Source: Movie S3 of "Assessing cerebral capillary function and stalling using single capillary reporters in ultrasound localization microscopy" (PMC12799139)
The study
The authors image the mouse brain with ultrasound through intact skin and skull, following single injected microbubbles (a contrast agent carried by the blood) to study flow in capillaries. Tissue and skull signal is removed by a singular value decomposition (SVD) filter applied to a block of consecutive frames; the block length is the ensemble size.

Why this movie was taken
To compare ensemble sizes. It appears to be in vivo data from an anaesthetised wild-type C57BL/6 mouse given Definity microbubbles by tail vein. The view is a small, strongly magnified region, so single image pixels are visible. Colour probably shows filtered ultrasound signal strength (dark blue low, cyan higher); no colour bar is seen. The label reads "Ensemble Size: 1000" in the first frame and 6000 in the last, so conditions seem to be shown one after another; the clock may restart between them. The printed time is 0.00 s in the first frame and 0.82 s in the last. Exact frame rate and brain region are not stated. Scale bar 0.2 mm.

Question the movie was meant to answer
Does ensemble size affect what can be seen of a microbubble in this region, and how?

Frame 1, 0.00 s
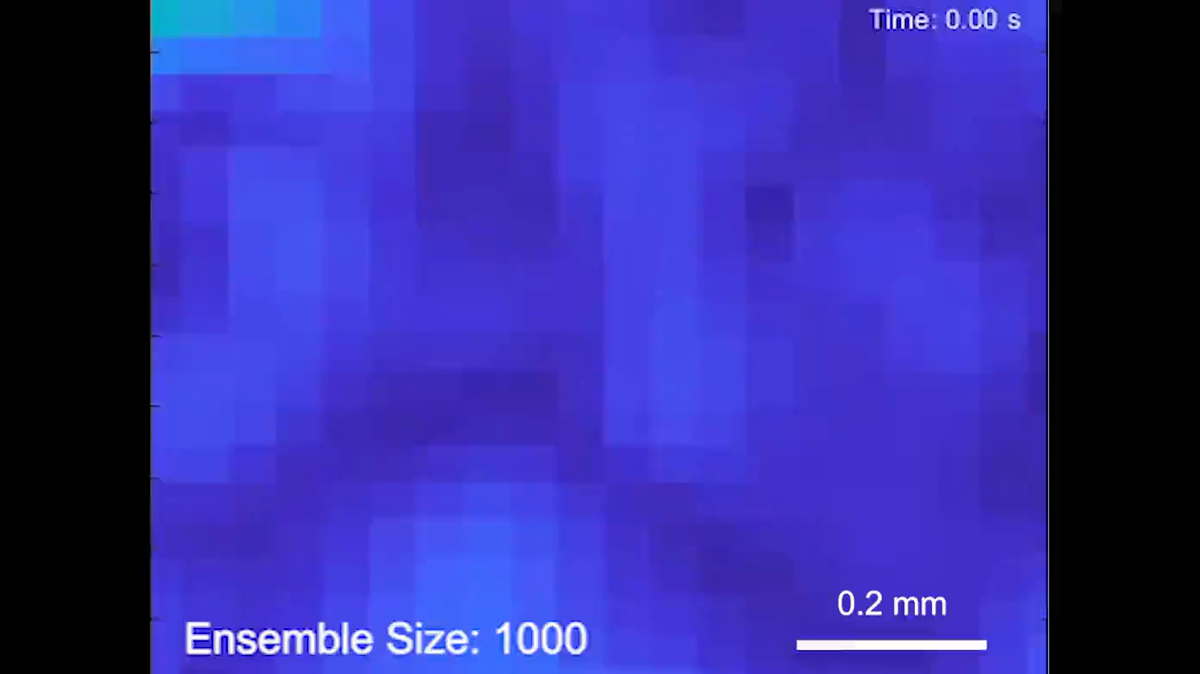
This piece of mouse brain, about 1 mm across, should hold a dense capillary mesh fed by arterioles and drained by venules. From other work, these capillaries are only about 4-6 µm wide, and red cells squeeze through them in single file at roughly a millimetre per second or less, slowly enough for oxygen to reach neurons. Flow in a single capillary can also stall for seconds or longer, for instance when a leukocyte plugs it. Definity bubbles, gas cores in lipid shells a few micrometres or less across, stay within the vessels and report plasma flow.

A bubble that creeps or stops is hard to tell from stationary tissue within a short recording block, so the SVD filter may remove it along with skull and brain echoes. The experiment asks whether longer blocks preserve such slow bubbles.

At the 1000-frame ensemble, no bubble stands out inside the region. The strongest echo is cut off at its edge and may be a bubble in a neighbouring vessel; the weaker patches within could be faint bubbles or residual noise. Each patch is far wider than a capillary, so its shape does not show vessel anatomy. One frame cannot distinguish empty capillaries from a slow bubble that was filtered out.

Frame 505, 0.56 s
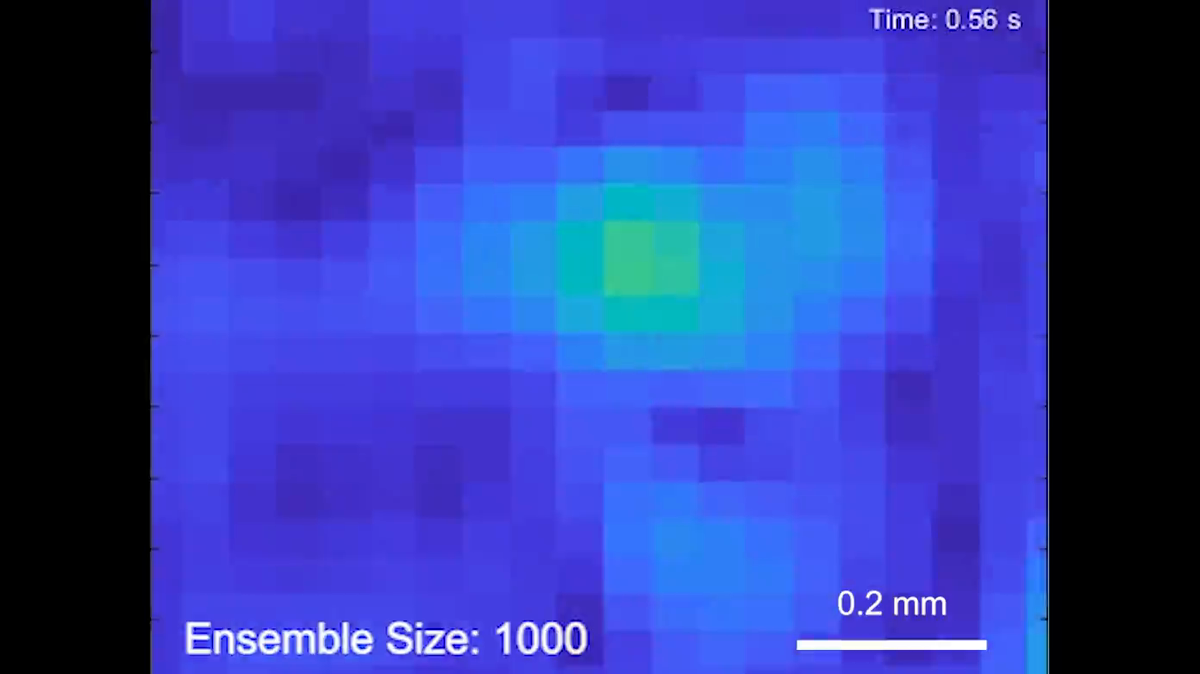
Fast blood brings a microbubble into this patch, where it brakes and lingers near the middle, as expected when plasma passes from an arteriole into narrower branches. If the clock is real time, its echo enters at the edge at 0.25 s, runs inward about 0.4 mm by 0.28 s at over 10 mm/s, slows to about 5 mm/s by 0.31 s, then turns back slightly and shifts less than 0.1 mm by 0.40 s. The second lobe stays about 0.2 mm to one side throughout, so it may be a distorted copy of the same echo. A weaker echo that crosses the opposite side at 0.21-0.25 s is probably a separate bubble.

The slow echo weakens from about 0.36 s, is lost in the background at 0.43-0.45 s, and is back in the same place at 0.46 s. A filter that treats a nearly stationary bubble as tissue would do this; drift out of the imaging slice could look similar. If the clock counts original frames, 1000 frames is only about a second.

From 0.46 to 0.50 s a newcomer runs in from the same edge at over 10 mm/s and merges with the central echo, so it may add to the brightness at 0.56 s.

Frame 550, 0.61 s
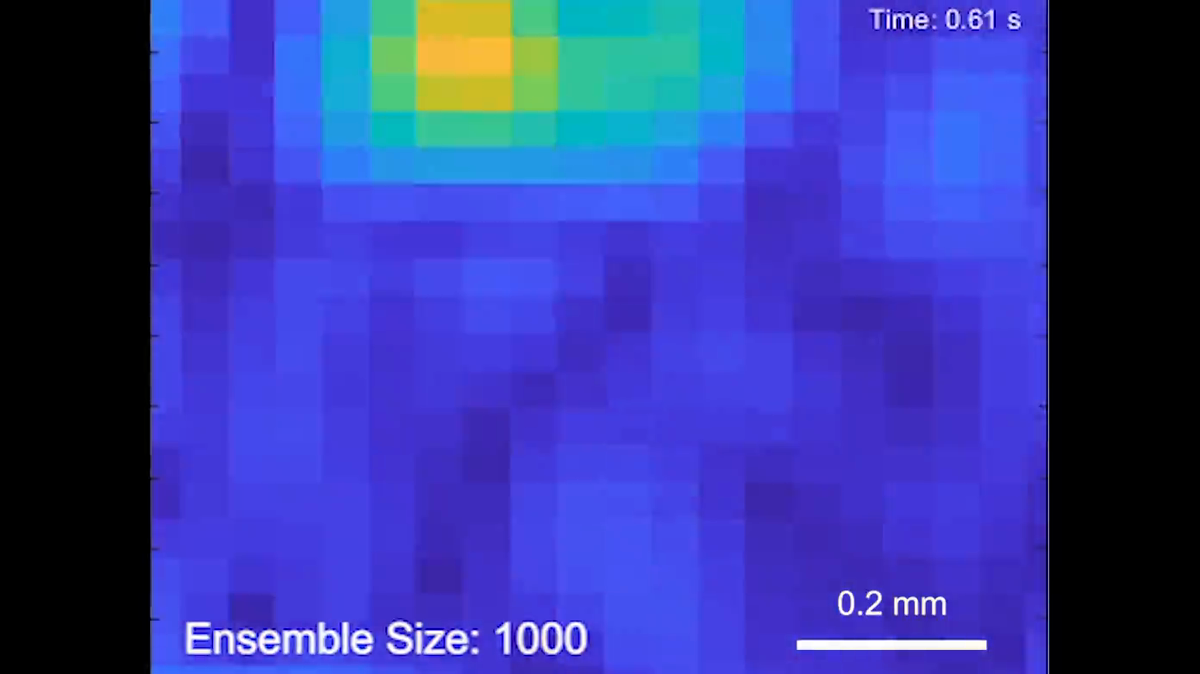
Plasma now carries the lingering microbubble out of this patch, gathering speed as expected when a capillary drains into a venule. From 0.56 to 0.58 s its echo shifts only about 0.07 mm. By 0.61 s it has travelled roughly 0.27 mm further to the region's edge and brightened, near 10 mm/s if the clock is real time. A slow phase between a fast entry and a fast exit suits a short capillary passage, although the vessels themselves are not resolved.

The fainter companion makes the same shift. It stays on the same side of the main echo, 0.2-0.3 mm away, as it did on arrival, although the direction of travel has changed. That favours a distorted copy over a second bubble swept along one vessel. The weak patch farther off does not follow to the edge. A brief jerk of the brain, such as a breath, could shift both echoes, though 0.3 mm in one direction would be large for that.

No comparable bubble echo remains in the centre. At 1000 frames that could mean absent or filtered out.

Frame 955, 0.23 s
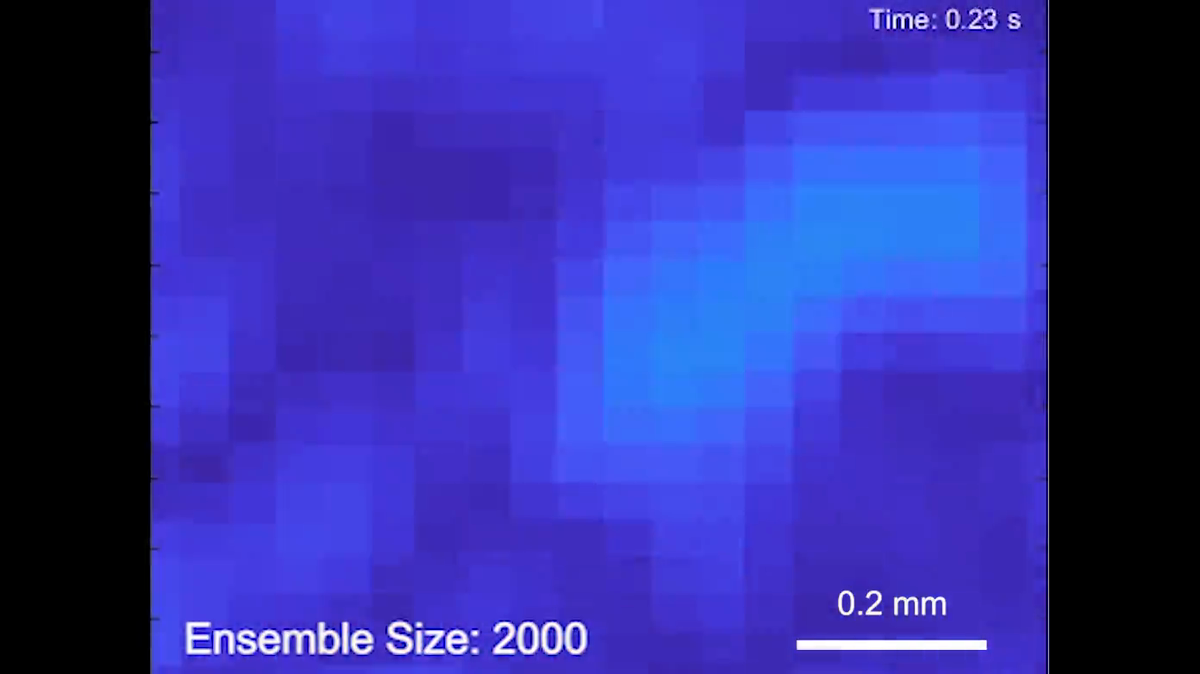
Blood clears the microbubble from this patch, and the switch to 2000 frames then probably replays the same stretch rather than showing a new delivery. In the 1000-frame run the outgoing echo reaches the edge by 0.62-0.64 s and is gone by 0.69 s, as expected once a bubble is carried into a draining vessel; a brief jerk would have returned it. A weaker echo slides along a neighbouring edge until about 0.67 s and may be another bubble. The middle then shows only brief flickers.

The clock restarts, and the edge echo at 0.00 s is much like the one that opened the 1000-frame run. Through 0.15 s the middle stays close to background, so no bubble is seen there before the main one is due.

By 0.23 s a weak, joined pair has appeared, one part near the middle and a brighter one about 0.2 mm away that has moved in from an edge since about 0.20 s at roughly 10 mm/s. The same early passage occurred at this clock time in the 1000-frame run, so it is distinct from the main bubble's 0.29 s echo. A bubble in a fast vessel fits; its tail could be blur, a second faint bubble or replayed noise.

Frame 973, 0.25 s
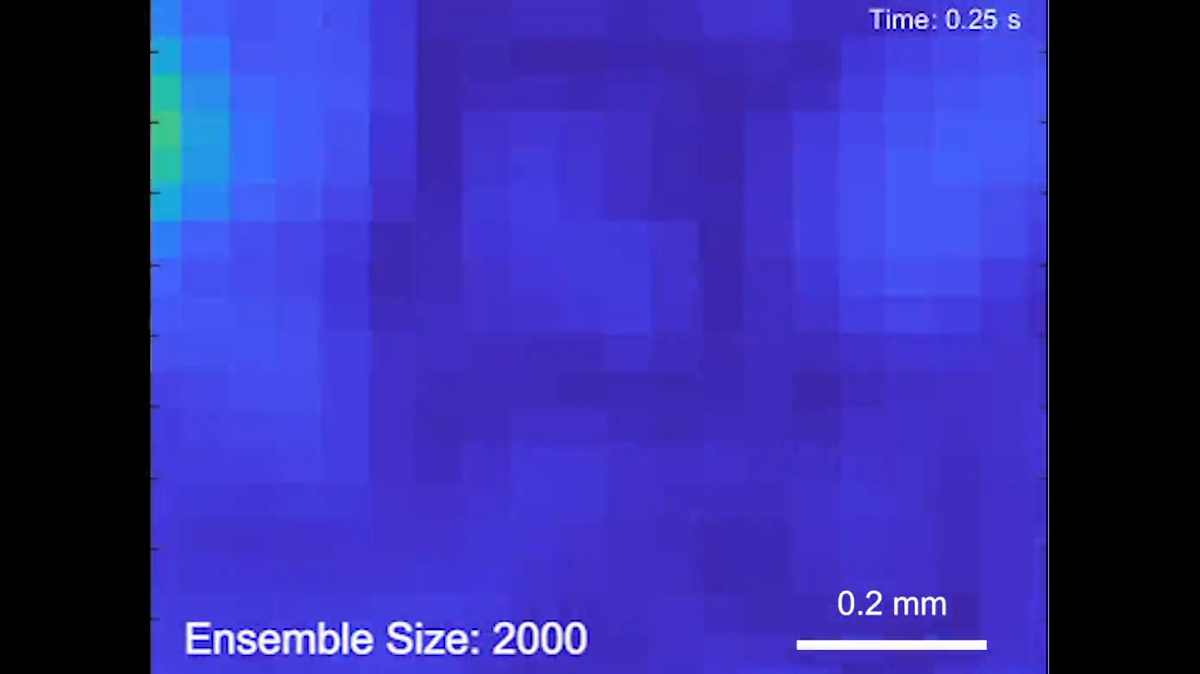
Blood sweeps the early microbubble out of one side of this patch just as it delivers the main one at the other. The pair seen at 0.23 s separates: the outer part brightens and moves about 0.15 mm outward by 0.24 s, over 10 mm/s if the clock is real time, then weakens at the edge. That pace suits an arteriole or venule rather than a capillary.

The part near the middle dims in place and is lost in the background by 0.24 s. At usual capillary speeds plasma would carry a bubble only about 0.02 mm in this time, so a bubble flowing away along a capillary fits poorly. The same brief appearance came at 1000 frames, so blur from the passing bubble, a quick crossing of the imaging slice or replayed noise is likelier than a bubble lodged there. The unequal behaviour of the two parts argues against one brain jerk.

A strong echo now appears at the opposite edge, about 0.85 mm away. That is too far for the same bubble, and its time and place match the main bubble's entry at 1000 frames.

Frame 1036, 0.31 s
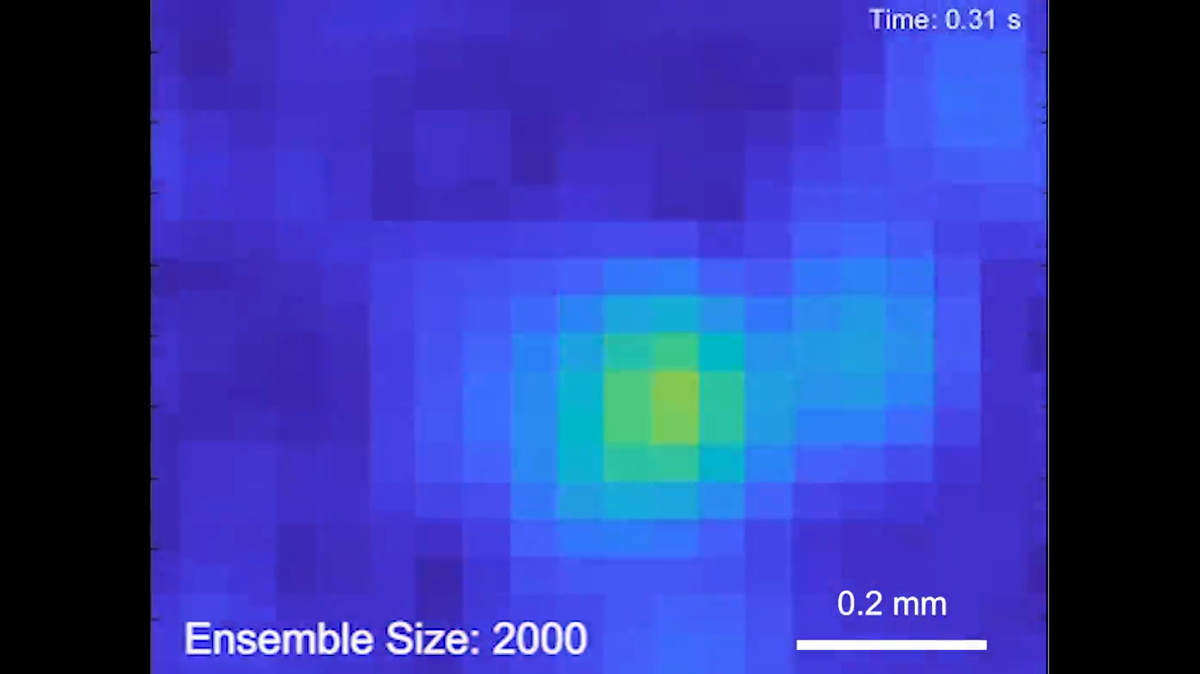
The blood again carries the main microbubble into the region, and it brakes near the middle, as expected when plasma passes from a fast arteriole into narrower branches. If the clock is real time, its echo travels about 0.4 mm between 0.26 and 0.29 s, over 10 mm/s. By 0.31 s it has slowed to about 5 mm/s, still faster than usual capillary flow, and it is dimming.

The 1000-frame run showed the same arrival at the same times, with the same dimming by 0.31 s. Filtering as tissue is therefore a poor explanation for this first loss: the bubble is still moving, and doubling the block length does not restore the signal. Drift within the thickness of the imaging slice is likelier. The slower phase that follows is where the filter should matter.

The fainter companion stays roughly 0.2 mm ahead, so it is probably part of one distorted echo, although a second bubble in the same stream is not excluded. Shared brain motion is a poor fit for so long a path.

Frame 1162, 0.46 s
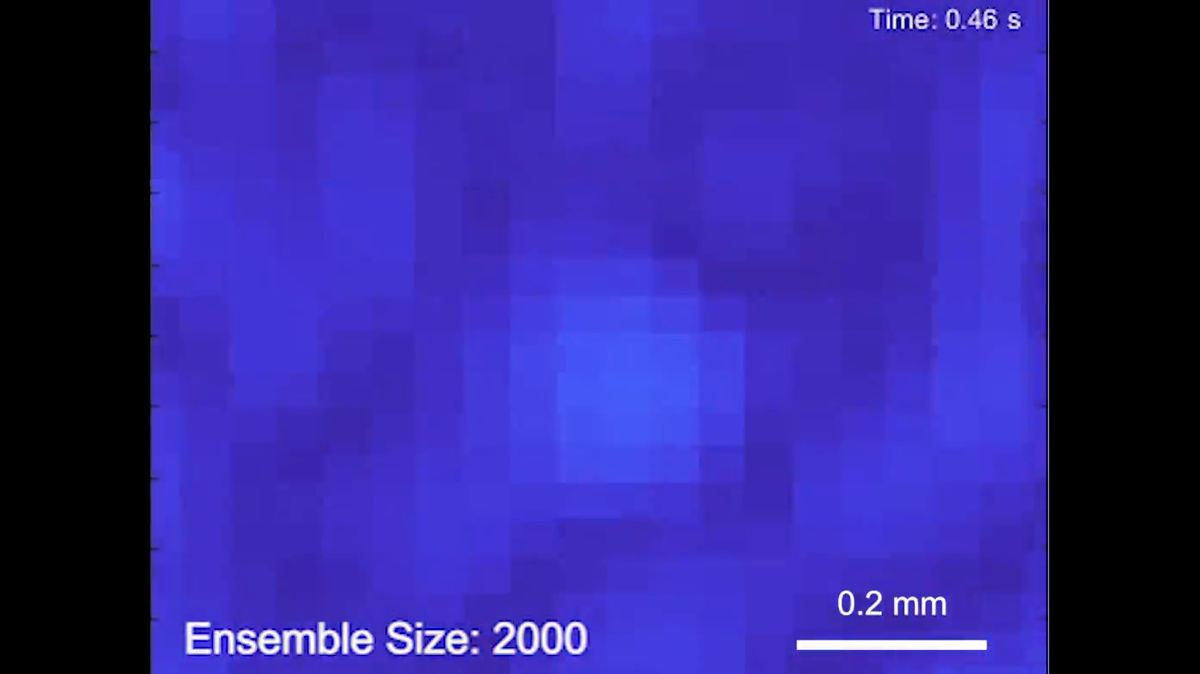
The microbubble that braked near the middle now creeps or is held in a narrow vessel, probably a capillary. After a small turn back at about 0.32-0.35 s, its echo drifts less than 0.1 mm by 0.46 s. That is below 1 mm/s if the clock is real time, within usual capillary flow, so a stall is not required. In awake mice, capillary red cells average about 0.7 mm/s [PMC6636997]. The companion fades by 0.41 s.

The central echo fades from strong to barely above background at 0.43-0.46 s. A filter that removes slowly changing signal would do this: arrival stands out, then the slow bubble is increasingly treated as tissue. Bubble shrinkage or drift out of the imaging slice could also dim it.

The 2000-frame filter helps: at about 0.37 s the echo stands roughly twice as far above background on this display as it did at 1000 frames. At 0.43-0.45 s a trace remains, where 1000 frames left nothing distinguishable. As the bubble and its path are the same in the replay, part of the fading must come from the filter.

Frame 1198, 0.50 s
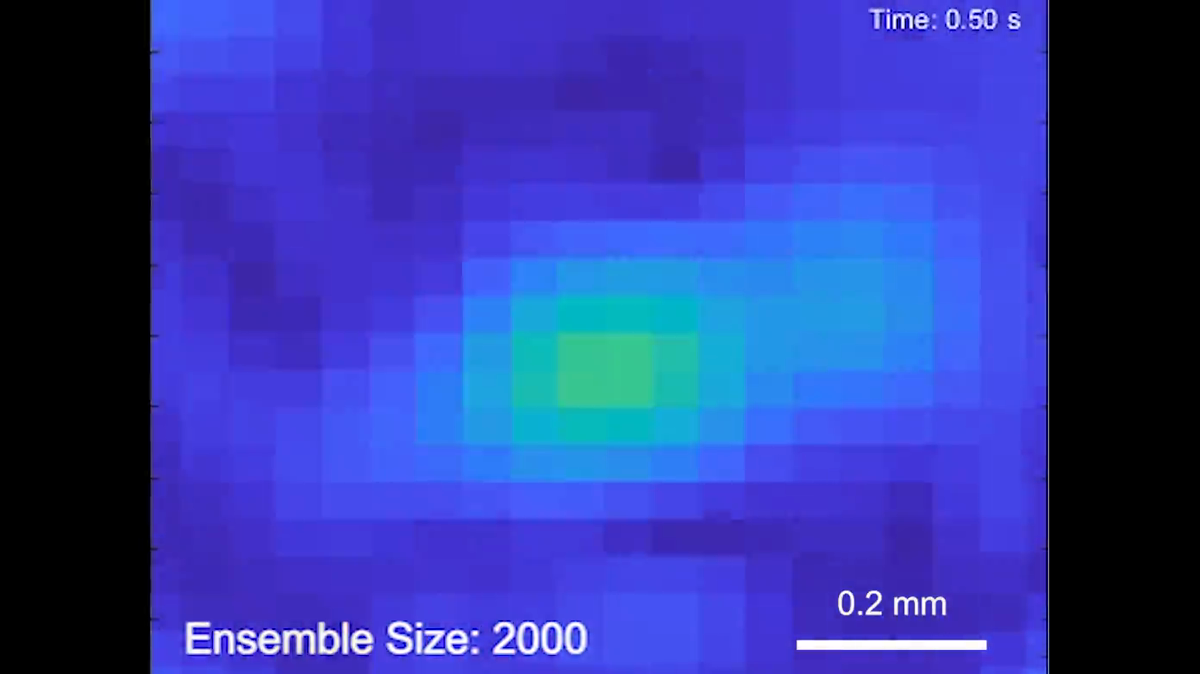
The central microbubble still seems held in its capillary while a second one probably rushes toward it in faster blood. The central echo recovers by 0.47 s, dims by 0.49 s and is strongest at 0.50 s, yet its peak stays within about 0.05 mm. That recovery argues against the shrinkage or lasting drift out of the slice I offered for its fading, and suits a lodged bubble that the 2000-frame filter passes only partly. A small pulse-driven nudge of the tissue may let more through.

The newcomer enters from the region's edge and covers roughly 0.3 mm by 0.49 s, above 10 mm/s if the clock is real time, suggesting an arteriole or venule. Because the central echo does not move with it, a shared brain jerk is unlikely. Overlap of their echoes probably adds to the brightness at 0.50 s, so the newcomer may have stopped there or be passing in a neighbouring vessel. The companion, about 0.2 mm beyond, also strengthens, but may be part of the same blurred echo.

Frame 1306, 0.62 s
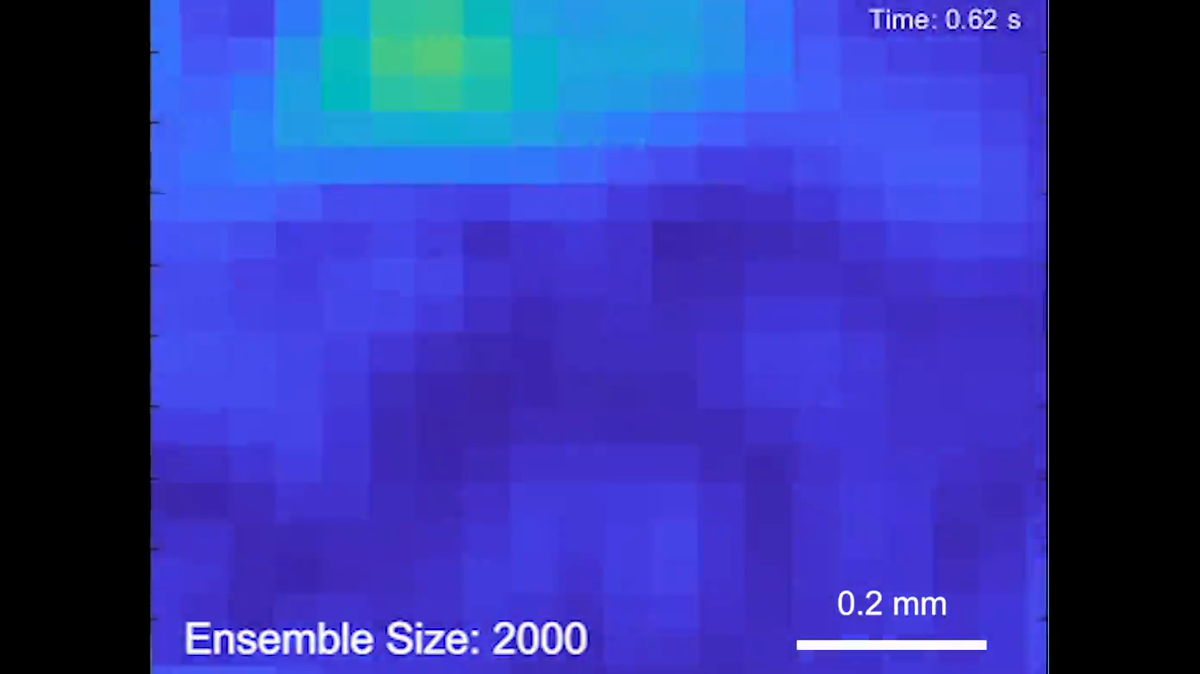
The microbubble leaves its holding place in two phases: a slow drift, then a fast exit, as expected when plasma carries it out of a capillary and into a collecting venule, where flow is faster. After brightening at 0.52 s, its echo creeps about 0.15 mm by 0.58 s, roughly 2 mm/s. It then covers about 0.1 mm by 0.60 s and a further 0.2 mm by 0.62 s, reaching the region's edge at near 10 mm/s. Release of a brief plug could begin the drift, but no blocking cell can be seen.

The companion follows at a nearly constant 0.2-0.3 mm, so it is more likely part of the same blurred echo than a second bubble. The newcomer never separates from the central echo, leaving its identity uncertain.

The exit matches the 0.61 s exit at 1000 frames, supporting a replay. From about 0.52 s the lead-in is equally bright at both block lengths, so once the bubble moves at a millimetre or two per second the shorter block is enough. A brain jerk fits poorly with this one-way path.

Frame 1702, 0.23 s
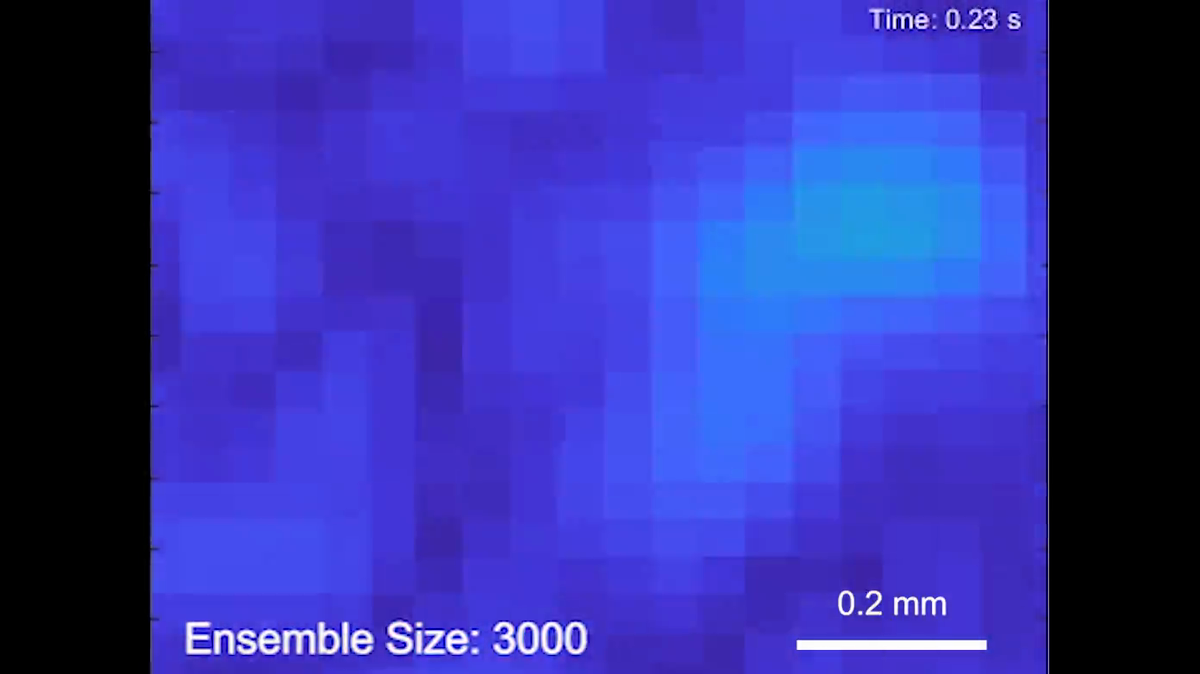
The capillaries near the middle probably hold no microbubble before the main one arrives. After the exit at 2000 frames, the region stays near background at 0.69 and 0.77 s, as expected if blood had carried the bubble away. Injected bubbles are sparse, so this silence does not mean that flow stopped.

The clock then restarts at 3000 frames, and the edge echo at 0.01 s supports another replay. The middle again stays near background through 0.15 s, although the longer block should spare a slow bubble better. The weak joined pair also returns at 0.23 s, strongest toward one side with a tail reaching about 0.2 mm toward the middle. Its brighter part again advances several hundredths of a millimetre between successive hundredths of a second, along the course it took before. Its return makes an artefact of one block length less likely, and a brief bubble passage through or near the imaging slice would fit. Noise in the same recording would also be replayed, so it is not excluded. The slow phase, the real test of 3000 frames, has yet to come.

